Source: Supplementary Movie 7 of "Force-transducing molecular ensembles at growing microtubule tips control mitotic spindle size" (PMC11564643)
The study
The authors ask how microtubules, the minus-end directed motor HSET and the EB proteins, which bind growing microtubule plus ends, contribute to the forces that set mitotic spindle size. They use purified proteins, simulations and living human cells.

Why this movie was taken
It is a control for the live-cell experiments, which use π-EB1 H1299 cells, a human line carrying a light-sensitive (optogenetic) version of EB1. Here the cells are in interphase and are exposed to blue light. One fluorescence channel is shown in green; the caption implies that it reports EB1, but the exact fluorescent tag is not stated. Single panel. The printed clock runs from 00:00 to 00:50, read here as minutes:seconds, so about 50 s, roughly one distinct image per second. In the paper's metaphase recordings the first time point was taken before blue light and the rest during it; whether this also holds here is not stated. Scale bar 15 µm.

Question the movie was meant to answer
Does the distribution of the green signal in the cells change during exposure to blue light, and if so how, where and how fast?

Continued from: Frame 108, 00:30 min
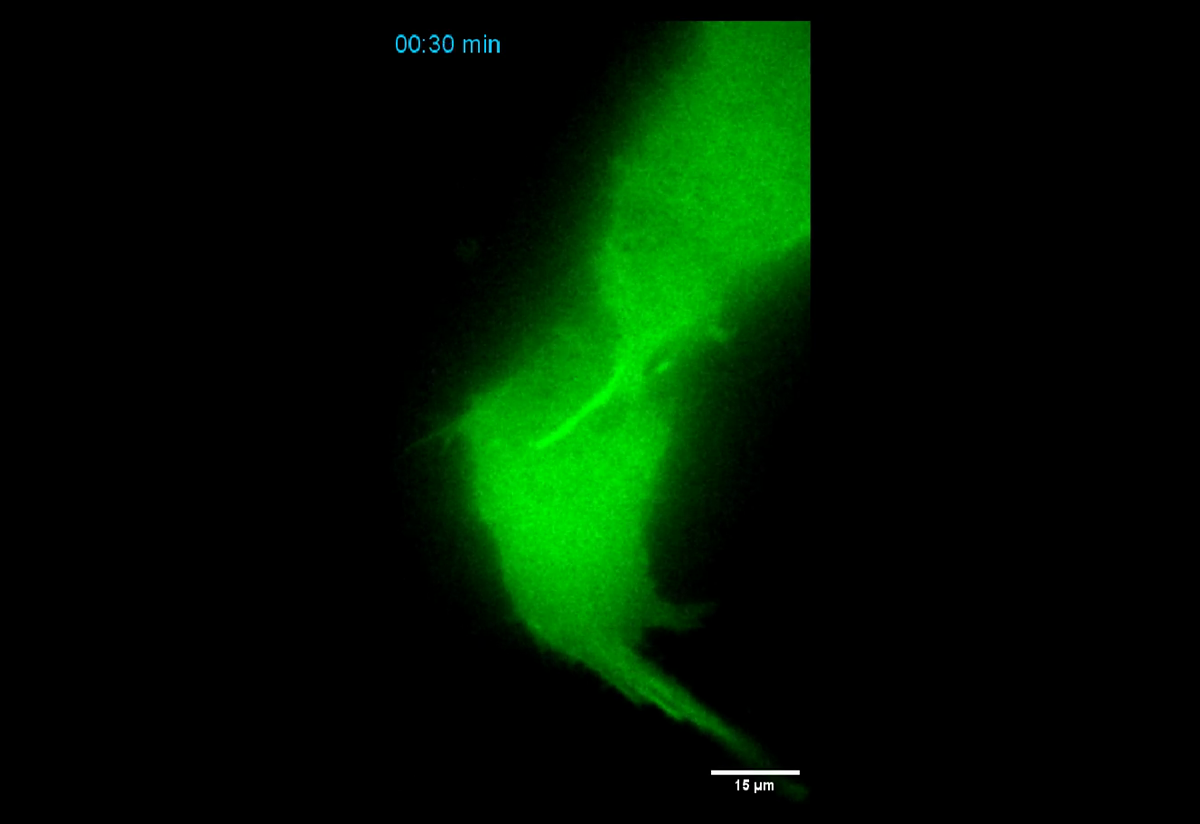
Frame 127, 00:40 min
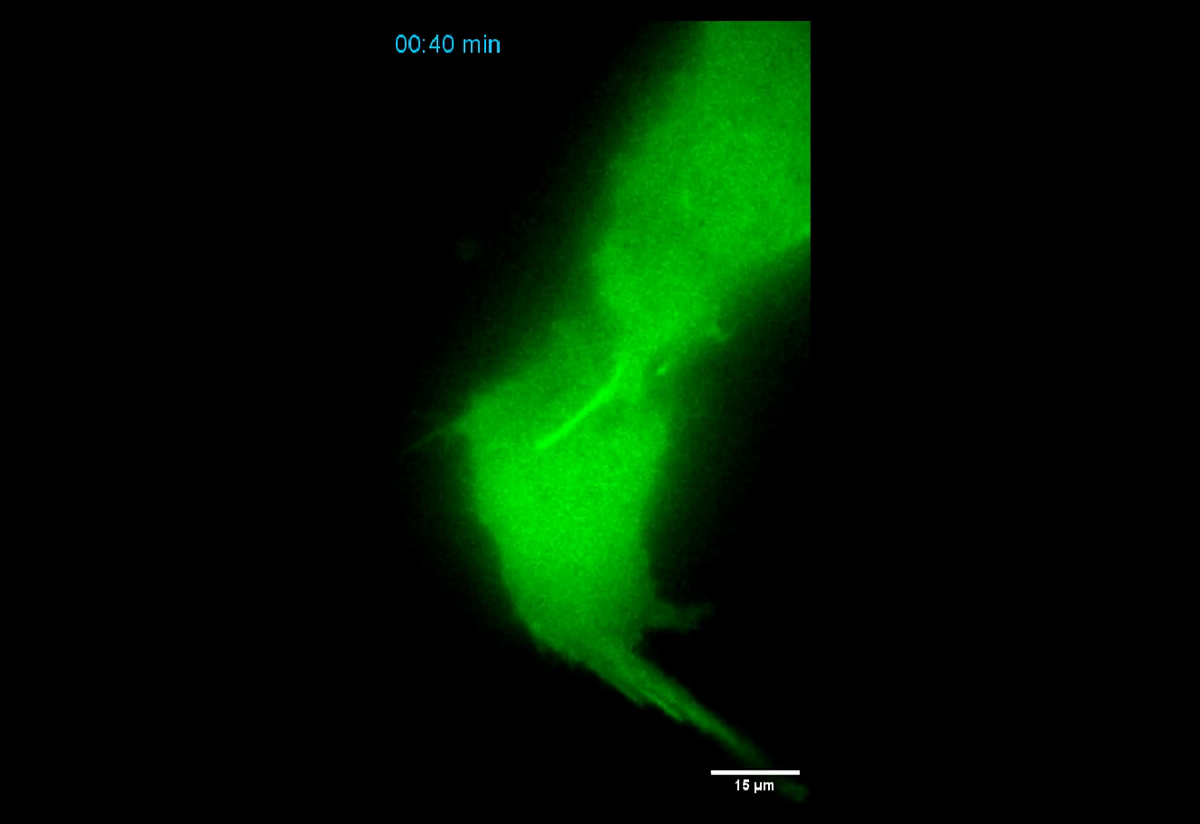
The tagged EB1 stays in its soluble state for another ten seconds: no filaments or moving comets return, and both cell bodies keep nearly the same brightness. Interphase plus ends typically grow about 2–3 µm in ten seconds, enough for a labelled comet to shift visibly. Earlier π-EB1 work found that light slows this growth while the microtubule-binding half stays on the ends (PMC9917429), so ends may well still be growing here with very little of the tagged half. LOV2 in another light switch returned to its dark state in human cells with a time constant of about 7 s (PMC7547724). About 30 seconds after most of the release, some rebinding would be expected if the light had stopped, so its absence now supports sustained illumination better than it did earlier.

The tail dims by a further few per cent. The contact line keeps its length but gradually becomes slightly thinner and dimmer toward the junction, and the short spot beside it shrinks. Slow focus drift, membrane movement or slow local release could explain these changes; none resembles the fast initial release.

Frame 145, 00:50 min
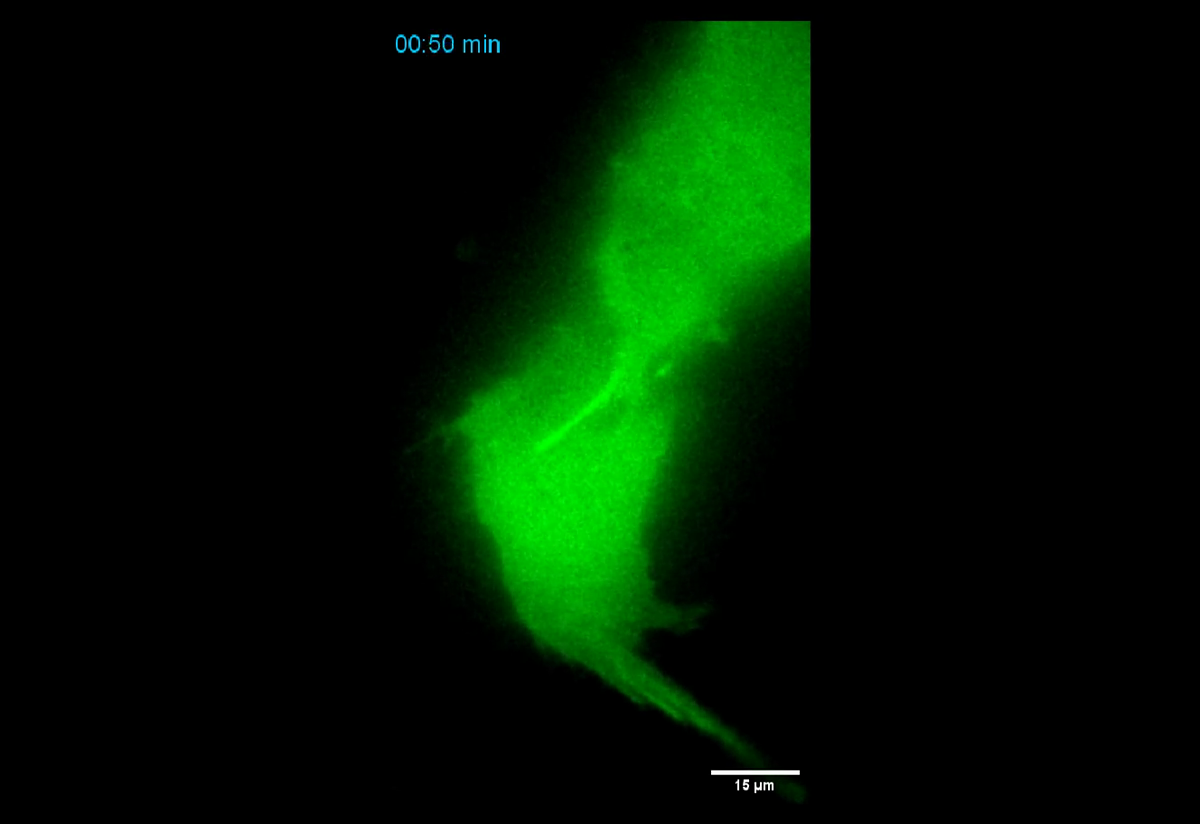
The tagged EB1 ends the recording still soluble: neither cell regains filaments or comets over these ten seconds, and both cell bodies keep nearly the same brightness. A few small dark specks in the upper cell, some close to noise level, are probably vesicles or other organelles that exclude the soluble protein.

Overall, the signal changed on two time scales. It left the filaments in both cell bodies mostly within about ten seconds, half of it in the first three to five, and then stayed dispersed for 40. The lower cell's tail instead lost nearly half of its signal, mainly between about 6 and 20 s, and is still dimming slightly. The first change fits fast opening of the LOV2–Zdk1 link and continued illumination holding it open; the second may be slower release from bundles or focus drift. The movie does not show re-binding in the dark, so reversibility is untested here, and it does not show whether the microtubules themselves persist or keep growing.

The contact line dims little if at all further, and the short spot beside it is again a small streak, which suggests fluctuation in shape or focus, not a lasting loss.

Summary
EB1 normally binds near growing microtubule plus ends, and its C-terminal half recruits partner proteins there. In π-EB1, known from other work, a LOV2–Zdk1 link joins the two halves until blue light opens it. At 00:00 both interphase cells carry signal on fine filaments, probably microtubules, over a diffuse cytoplasmic pool. The filaments lose half of their contrast in about 3–5 s and most of it by 10 s, while the cytoplasm of both cells becomes smoother and brighter. The tagged protein, probably the C-terminal half as in earlier π-EB1 lines (PMC9917429), has most likely been released and now diffuses freely. No filaments or comets then return up to 50 s, so light is probably holding most links open. Both cell bodies brighten by about 15–30% by 20 s, then change little. The lower cell's tail loses nearly half of its signal, mostly between 6 and 20 s, while the line near the cell junction persists and dims slightly at its junction end. Microtubules themselves are not labelled, so their fate is unknown.

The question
Yes, the distribution changes: signal on cytoplasmic filaments becomes diffuse throughout both cells, about half of it within 3–5 s and most by 10 s, and stays so until 50 s. The frames at 00:00, 00:03, 00:06 and 00:10 show the change; those from 00:15 to 00:50 show its persistence. The movie answers what, where and how fast clearly, but the cause only partly. It has no marked light onset, although both bodies start to brighten only after about 2 s, and it has no unlit control and no dark recovery. Clear comets were hard to see even at the start, so loss specifically from plus ends is inferred. Focus drift may contribute to later softening, but poorly explains the rapid, selective filament loss beside a sharp junction line.

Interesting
First, the line near the junction outlasts the filaments by about 40 s. It may be a membrane fold or protrusion filled with soluble protein, or a bundle holding EB1 independently of light; its core is near the top of the display range, so early losses could be hidden. I favour a fold, with low confidence; membrane and tubulin dyes with z-stacks would distinguish these.

Second, the tail loses signal over tens of seconds, far more slowly than the body's filaments, while a faint patch several micrometres beyond its original tip appears at about 5 s and levels off by about 17 s. Released protein may escape bundled microtubules slowly and spread along the narrow tail, but focus drift is equally plausible. Illuminating only the tail, with an inert volume marker and focus lock, would test this.

Third, the whole field brightens by nearly a fifth, more than simple transfer between structures in one plane should give. A focus change could do this. So, in principle, could tag brightening: in other work LOV2 quenches nearby fluorescent tags and light relieves it (PMC7547724). Whether that happens here is a guess; a π-EB1 with light-insensitive LOV2, imaged with focus lock, would test it. Neither cell shows a dark nucleus before or after release, so nuclear entry cannot be judged.

